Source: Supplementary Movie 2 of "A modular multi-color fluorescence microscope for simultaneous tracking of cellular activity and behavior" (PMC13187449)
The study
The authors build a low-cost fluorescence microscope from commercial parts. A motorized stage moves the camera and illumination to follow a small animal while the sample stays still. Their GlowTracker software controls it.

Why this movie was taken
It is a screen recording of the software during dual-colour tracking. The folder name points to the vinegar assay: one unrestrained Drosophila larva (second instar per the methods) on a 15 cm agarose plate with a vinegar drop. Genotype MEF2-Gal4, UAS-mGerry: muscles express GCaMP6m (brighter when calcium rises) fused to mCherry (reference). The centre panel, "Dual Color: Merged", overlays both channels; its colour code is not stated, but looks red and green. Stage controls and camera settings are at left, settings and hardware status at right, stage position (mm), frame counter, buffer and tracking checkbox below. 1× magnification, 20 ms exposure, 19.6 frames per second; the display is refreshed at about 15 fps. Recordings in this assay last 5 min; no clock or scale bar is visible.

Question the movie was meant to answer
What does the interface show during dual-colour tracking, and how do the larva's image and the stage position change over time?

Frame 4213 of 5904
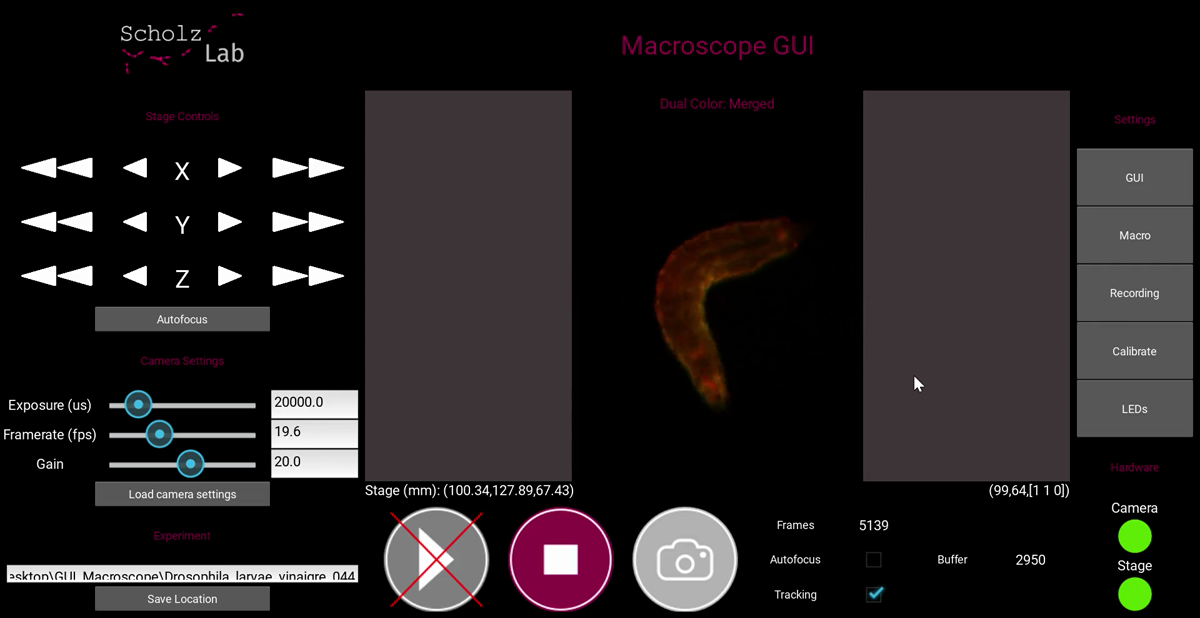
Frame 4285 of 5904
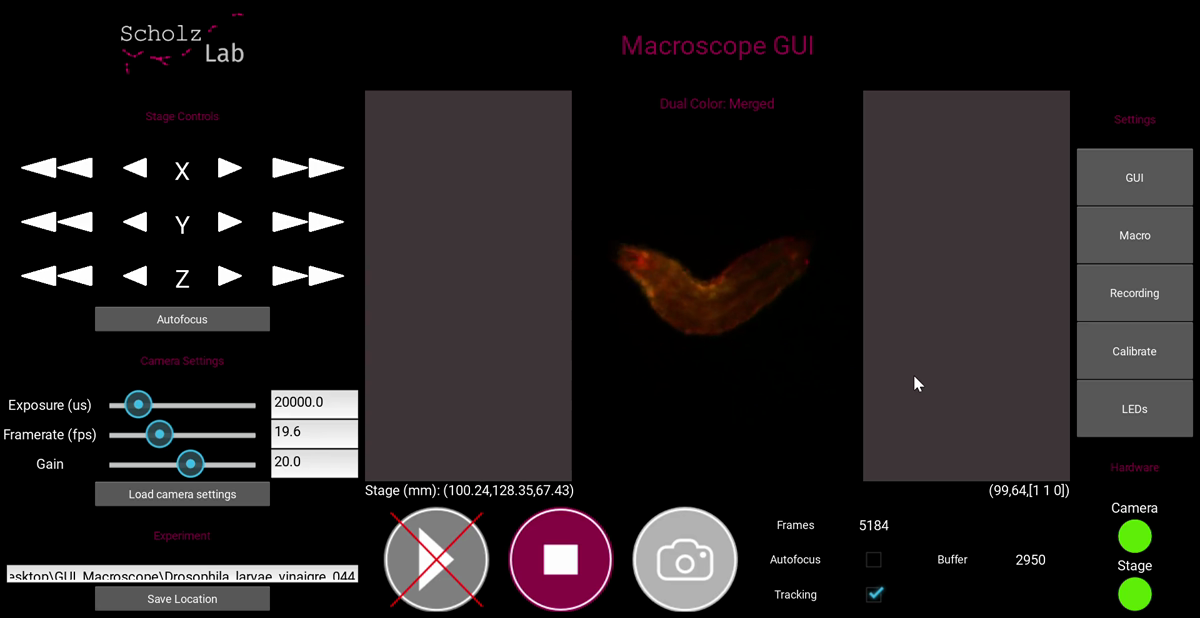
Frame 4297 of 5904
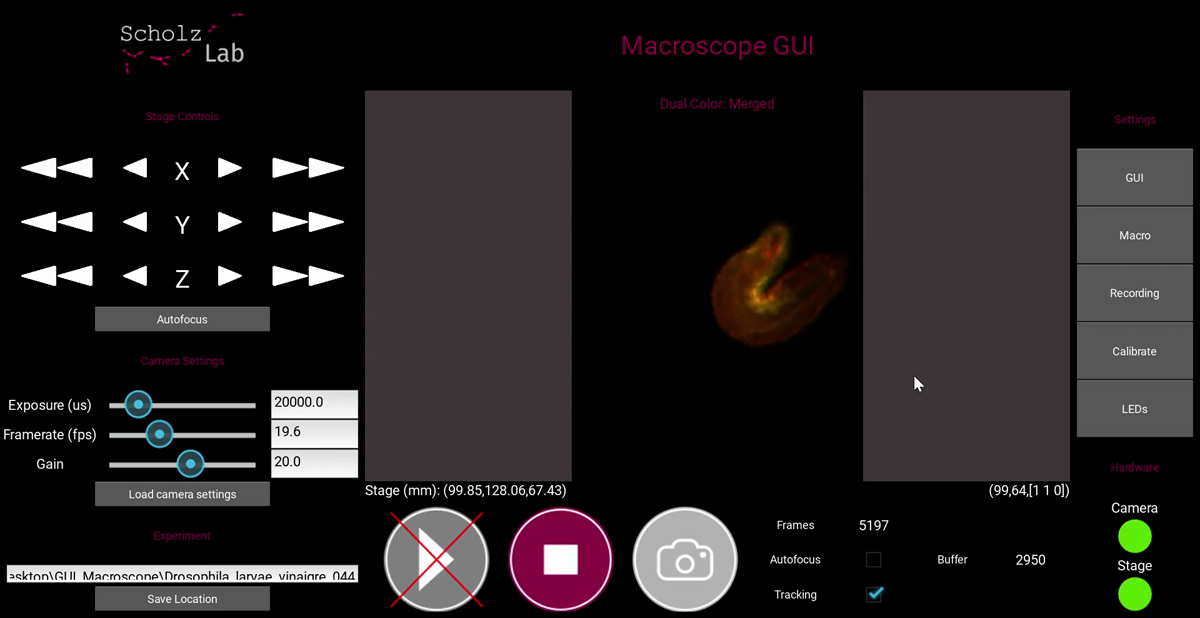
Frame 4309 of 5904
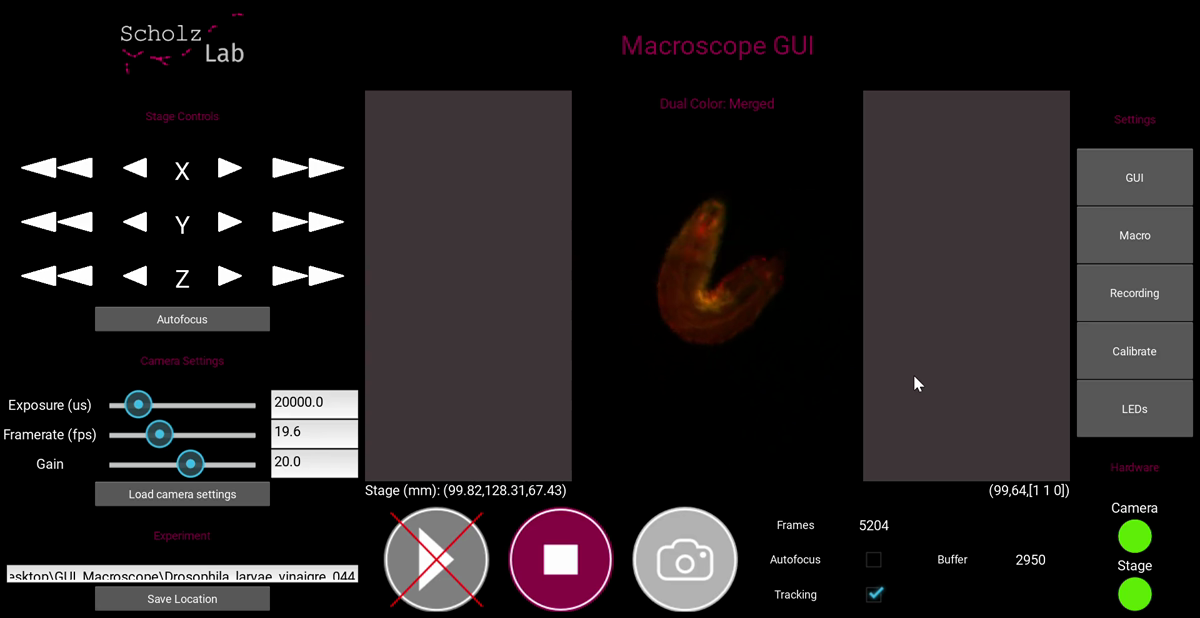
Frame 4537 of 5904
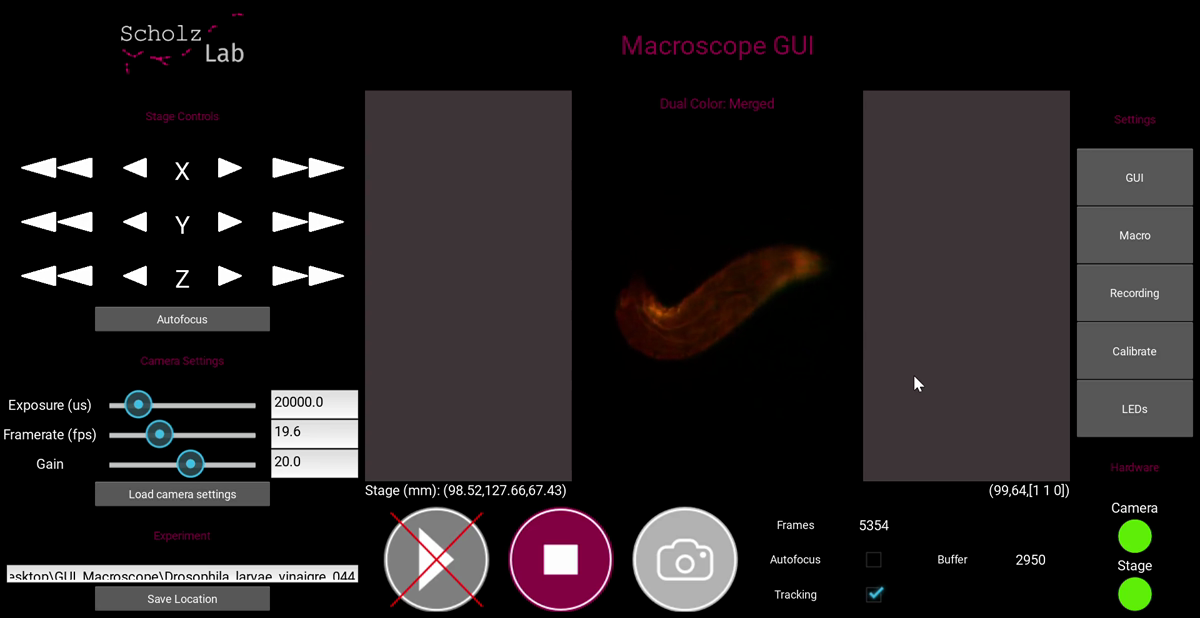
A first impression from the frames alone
GCaMP-rich crease moves tailward round a hairpin before any peristaltic wave crosses the body. Seen: GCaMP relative to mCherry is concentrated at the inner fold in mid-body (4297, 4309, 4377). By 4537 it is at a fold just in front of the tail, while the lengthened front is mostly mCherry-dominated. At 4537 the crease lies on the mCherry-favoured side of the field, so uneven detection does not explain it. My notes could follow no full wave until the body straightened near 4714. Known: in published thermotaxis work the bend moves tailward as new waves draw rear segments through it. Inference: one-sided contraction may be handed from segment to segment toward the tail, opposite in direction to forward peristalsis. Alternatively, the head's pull folds rear segments passively round the bend.

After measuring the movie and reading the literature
Bright crease slides tailward as larva turns
When one fly larva turns sharply, the muscles on the inside of the bend look brighter in a calcium reporter and the bend moves toward the tail, as described for bends in 2011; in one finely sampled turn it moved between two crawling waves, but whether the muscles are active there or just folded is untested.

A turning fly larva contracts one flank of its front, and the bend then moves back along the body. The first reader saw a GCaMP-rich crease doing this before any crawling wave. The crease is real; the history drawn from still frames is not.

Two results went against it. The cited frames mix three folds: 4297-4309 is on the opposite flank to 4377 and 4537, and the last fold was made anew at about 4431 by a head retraction and sweep. And waves were not absent: a bilateral band lies ahead of the crease at 4511, and a wave runs from tail fold to front over 4551-4571, with more before 4714.

What holds: in 564 sampled frames the GCaMP/mCherry ratio is higher on the concave flank (r=0.66), reversing sign with the turn, which a fixed field gradient cannot do. Twelve of 13 bend episodes have a tailward slope, one only weakly; the thirteenth looks like a tracing error. The last fold went from 0.29 to about 0.89 of body length in 3.6 s.

This is the sequence of Lahiri and colleagues (2011): one-sided contraction at T3-A3, waves restarting within a large bend, the bent region moving tailward. The core is known.

One narrower part survives. In Movie 3, frames 349-363, the concave ratio crest moves from 0.26 to 0.51 of body length while a red landmark stays near 0.27 and the next wave is only at the tail. That is one sweep of two: in the earlier sweep the crest stays at the landmark. In the main movie 7 of 12 episodes advance without a detected convex-flank band, against bands in 5 of 7 straight-crawling frames, but 0.33 s sampling cannot exclude weak or short waves. All this is probably one larva.

The cause is untested. mCherry brightens too, ratio and curvature rise nearly together without a consistent leader, and there is no calcium-insensitive green control. In the second fold much of the shift is front elongation.

The source paper says turns come from asymmetric contraction but plots only straight crawling; Fig. 1 and Supplementary Figs 3-4 add nothing on turns. I judge this a calcium-reporter view of a known manoeuvre. A tailward one-sided motor sequence between waves remains possible (about 17%).

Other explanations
1. Active tailward relay of one-sided excitation. For: crest crosses tissue in one Movie 3 sweep; ratio exceeds mCherry change. Against: the other sweep stays put; no consistent lead over curvature; 0.24-0.52 is roughly the T3-A3 pivot (my mapping, inference). About 20% as a contributor, not exclusive of the best explanation.
2. Passive folding by head pull, with compaction or stretch brightness. For: near-zero lag, strong mCherry rise. Against: ratio still up 0.3-0.5 ln units at the crest. About 45% as main driver.
3. Optics: green and red differing in depth, scatter or focus at a fold. For: no green control. Against: present at moderate bends (4-5 rad per body length) in Movie 3. About 15% for the ratio excess.
4. Misregistration or field gradient alone: excluded as main cause by sign reversal with bend sense; biases absolute ratios.
5. Front elongation shifting body-fraction coordinates: explains much of the second fold. Elsewhere fold-to-tail falls 187 to 100 px (4191-4231) and 147 to 65 px (4361-4401).
6. Undetected short wave starting at the bend: open for the main movie at 0.33 s sampling.

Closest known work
Nearest: PMC3156121 (Lahiri 2011; opened). Same: fluorescent-muscle larvae on a tracking stage; one-sided T3-A3 contraction centred on A1; side-specific fluorescence rise in head sweeps; asymmetric region moving tailward; after large sweeps waves start within the bend and pull rear segments round the pivot. Differs: thermal stimulus, no calcium ratio, progress tied to successive waves. Left as new: a ratiometric calcium-reporter view, and one sweep with tailward travel inside an interwave interval.
PMC4637366 (opened): asymmetric fictive activity T3-A5 in isolated CNS, 19% with backward waves; no body.
PMC6624193 (opened): left-right proprioceptor calcium difference follows turn angle; sensory, not muscle.
PMC6636753 (opened in part): model bends without asymmetric muscle drive; makes the passive rival plausible.
Abstract or opening only: PMC4446794, PMC5117870, PMC4707863, PMC13615696.

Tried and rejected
Laboratory-frame test of whether the fold stays fixed: stage readout transcribed but the pixel-to-mm fit left about 0.17 mm residuals, not used. Skeletons fail in closed hairpins; hand midlines at 4441-4471; inner-flank sampling at 4301 and 4481-4501 unreliable. A check lag table mislabelled best lags (NaN); replaced in a check (-0.46 to +0.18 s, near the sampling step; anterior and middle near zero). Movie 3 after about frame 431 discarded, segmentation failed. Movie 3 correlation lags behind 0.6 body length not interpreted, weak r, though their sign (ratio first, up to 0.8 s) would favour activity. Convex-band baseline is a rolling median and can hide sustained signals. First version probability of 0.25 for the novel case lowered after a check.

